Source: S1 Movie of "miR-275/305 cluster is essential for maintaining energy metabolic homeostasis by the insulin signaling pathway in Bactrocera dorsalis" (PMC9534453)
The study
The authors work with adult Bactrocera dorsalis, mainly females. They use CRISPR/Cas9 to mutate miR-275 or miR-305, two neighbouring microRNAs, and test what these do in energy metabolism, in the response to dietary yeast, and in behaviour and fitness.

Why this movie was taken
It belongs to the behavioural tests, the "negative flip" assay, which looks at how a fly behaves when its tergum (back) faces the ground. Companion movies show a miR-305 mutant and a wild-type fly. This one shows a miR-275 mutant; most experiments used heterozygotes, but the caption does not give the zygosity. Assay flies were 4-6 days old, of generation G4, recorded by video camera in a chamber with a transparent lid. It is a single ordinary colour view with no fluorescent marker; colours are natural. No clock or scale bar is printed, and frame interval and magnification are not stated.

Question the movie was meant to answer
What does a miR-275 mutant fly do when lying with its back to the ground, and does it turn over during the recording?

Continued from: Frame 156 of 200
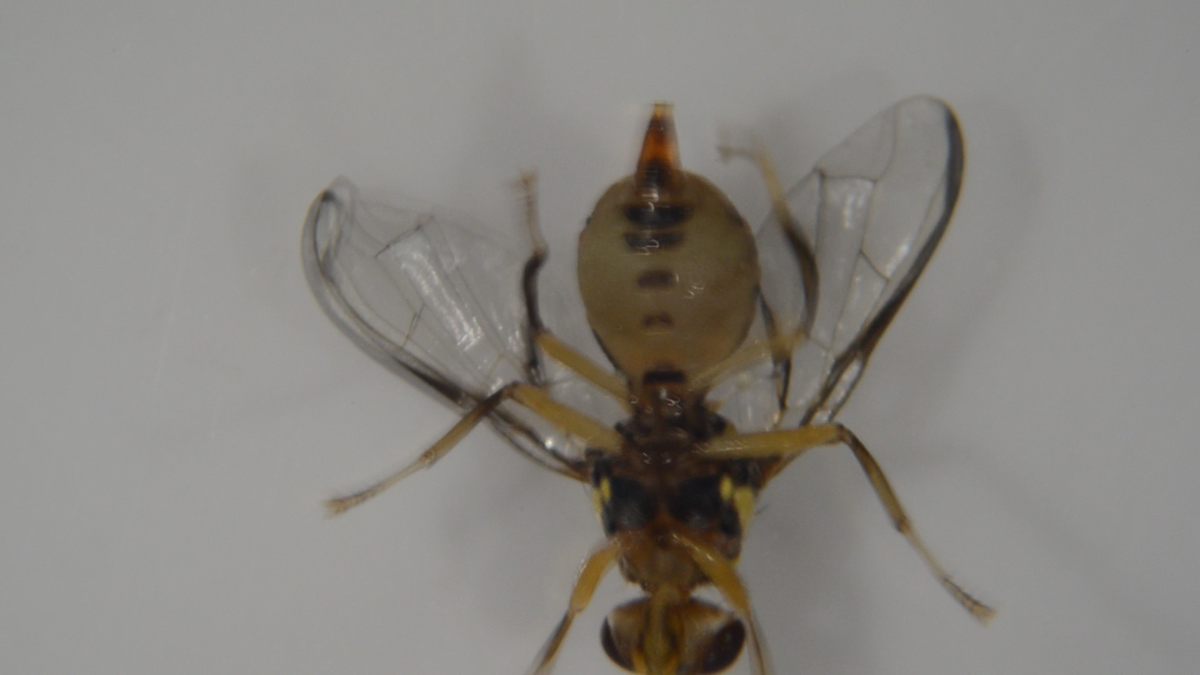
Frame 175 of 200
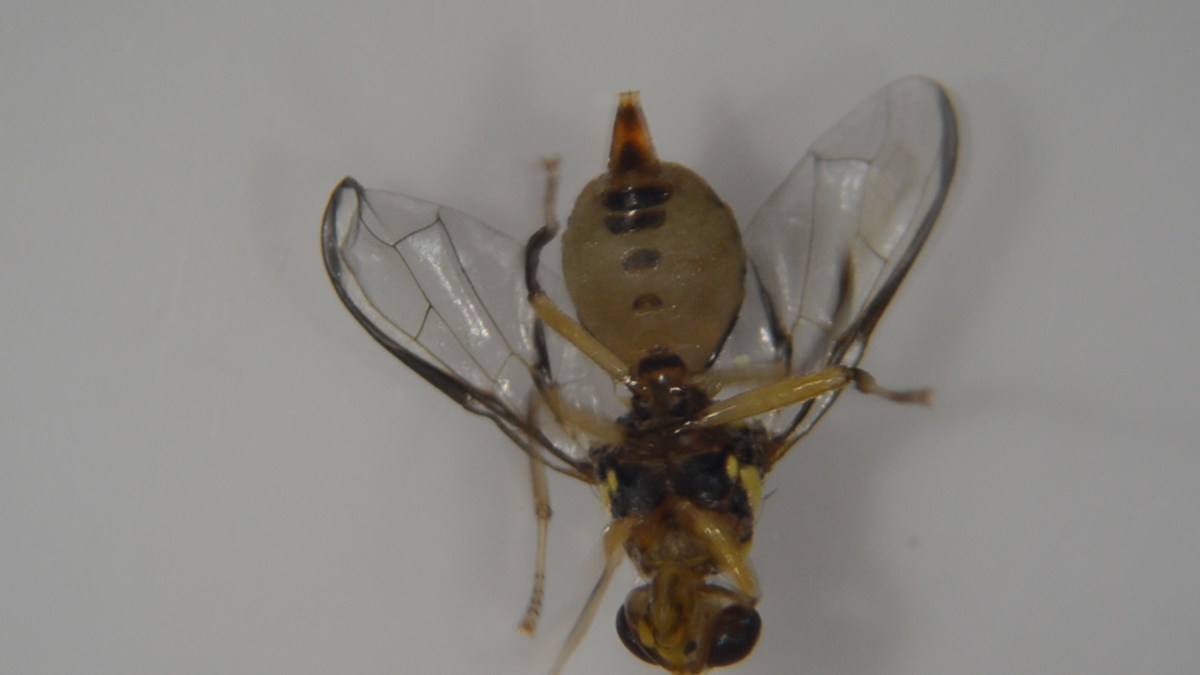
The mutant settles after her turn, searches with individual legs, and then rebuilds the crossed-leg posture that came before her last shaking burst; she is still on her back. Her abdomen rocks slightly back toward her left and then stays nearly still, apart from one brief twitch. In that twitch her trunk smears sideways and shifts a little headward and left for about two frame steps as her left middle leg swings headward. The twitch dies out without the right-side preparation or a turn.

Her left middle foot sweeps outward, then headward, ending beside the head without a visible grip. The right hind leg stretches past the abdomen tip, then swings headward in stages. In its last, fast step the right wing smears with it while the abdomen stays sharp, which again favours the leg levering the wing. The right middle femur then folds tailward across the hind femur and its foot draws in.

This time the trunk scarcely trembles as the legs cross: the abdominal glints, streaked after the burst and again in the twitch, have shrunk almost to points. The posture has returned without the loading that accompanied it before. Returning to it so soon suggests a repeatable bracing program, probably thoracic, but less force may be going into it.

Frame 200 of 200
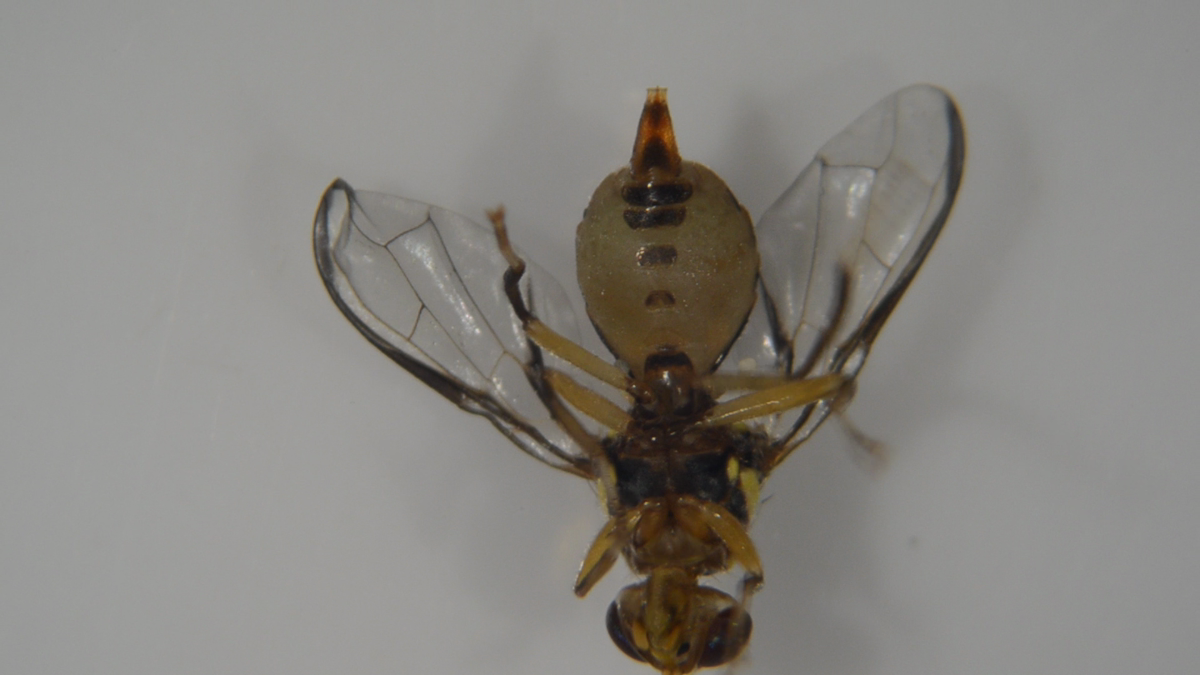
The mutant ends the recording still on her back, and the leg crossing I read as preparation leads to no visible burst. Her right middle femur comes in against the hind femur, moves off, and folds back again, yet her trunk only drifts slowly, abdomen toward her right by about 3 degrees. So crossing is not a reliable trigger; it may be part of ordinary leg cycling or an attempt that was aborted.

Searching continues instead. Her left middle leg sweeps outward, folds, and stretches headward; the right hind femur swings tailward, clear of the middle femur, then returns headward. The trunk stays free of the trembling that came with this leg's earlier headward swings, the longest calm spell of the recording. She may be tiring or only pausing; earlier lulls ended in new bursts. At the end the left hind leg shifts away from the abdomen and the forelegs fold beside her head. No foot gains a clear hold.

Within this recording she never turns over, despite lasting drive on both sides. Probably her output lacks purchase, leverage or timing, with energy shortage or abdominal bulk also possible. Linking that failure to miR-275 needs matched tests of many mutant and wild-type flies.

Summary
A fly on its back must sense lost footing, drive its legs and often its wings, and turn leg force into a roll. This miR-275 mutant female retains the drive but never achieves the roll. She alternates between searching with individual legs and whole-body bursts. Most bursts share a form: the right hind femur swings headward, its foot usually lying over the wing, the trunk trembles and creeps headward, the body lurches or swings, and then it springs back tailward to nearly where it began. Bursts around frames 26–31, 56–60 and 85–91 turn her abdomen toward her right. A weaker one (116–122) turns her only about 2 degrees before rocking back. Two bursts, 133–138 and 150–156, shake the trunk strongly; only the second turns her. She also drifts partly back leftward between bursts. Leg crossing at frame 175 brings no trembling and no burst by frame 200. Any tilt is slight and not kept; the net result is roughly 25 degrees of turning on her back. Her thoracic motor circuits are probably active, while purchase, leverage or timing seems to fail.

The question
The mutant struggles repeatedly but does not turn over: her sternites and leg bases face up from frame 1 to frame 200. She is not paralysed, since legs on both sides move throughout and bursts move her whole body. These give yaw, sliding or shaking, without lasting roll.

For this one fly and this recording, the movie answers the question clearly. The companion movies give context. The miR-305 mutant also lies on her back throughout, moving her legs with wings still. In the wild-type movie several flies run, fly and jostle; one tumbles with whirring wings, apparently underside up at times, and is on its feet within the recording. That wing use is the clearest contrast with this mutant, whose wings stay spread without visible beating. These are single, unmatched examples, zygosity is unknown and recording length is unstated, so she might right herself later and gene function is only partly addressed. Energy shortage, weak muscle, poor coordination, slippery floor and abdominal bulk remain possible causes.

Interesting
1. Her trunk trembles in most build-ups (from about frames 17, 44, 79, 113, 132 and 144) and shakes hard at 135 and 151, while her wings stay much sharper and the knob of her right haltere stays compact whenever the trunk is not badly blurred. In flight, halteres beat with the wings (PMC8629423), so leg or abdominal muscles working against braced wings are a likelier source than the flight motor. Confidence is high for the trembling, low to moderate for its source. High-speed video with sound, or flight-muscle recordings, would test it.

2. Each headward push is undone by a tailward slide of about 3–4% of her head-to-oviscape length, as if she were loading a spring, perhaps the wings and their hinges. Her right hind foot crosses over the wing before several bursts (frames 85, 116, 135, 151) and may lever or brace it. In cockroaches, pushing with open wings lowers the barrier that leg flailing must overcome to roll (PMC8315797); here the spread wings may instead hold her. Confidence is high for the push and return and low for its purpose, because crossing at frame 175 produced no burst. Side-view tracking in many mutant and wild-type flies, with floors of different grip, would test it.

3. Her abdomen is broad and rounded, with widely separated sternites, but the miR-305 female looks much the same, so this is not evidently a miR-275 trait. Yolk accumulates at four to six days (PMC3646606), and food, fluid or fat could add bulk that hinders rolling. Confidence is low for any link to miR-275. Weighing, dissection, lipid and water assays, and righting tests after controlled feeding would separate these.

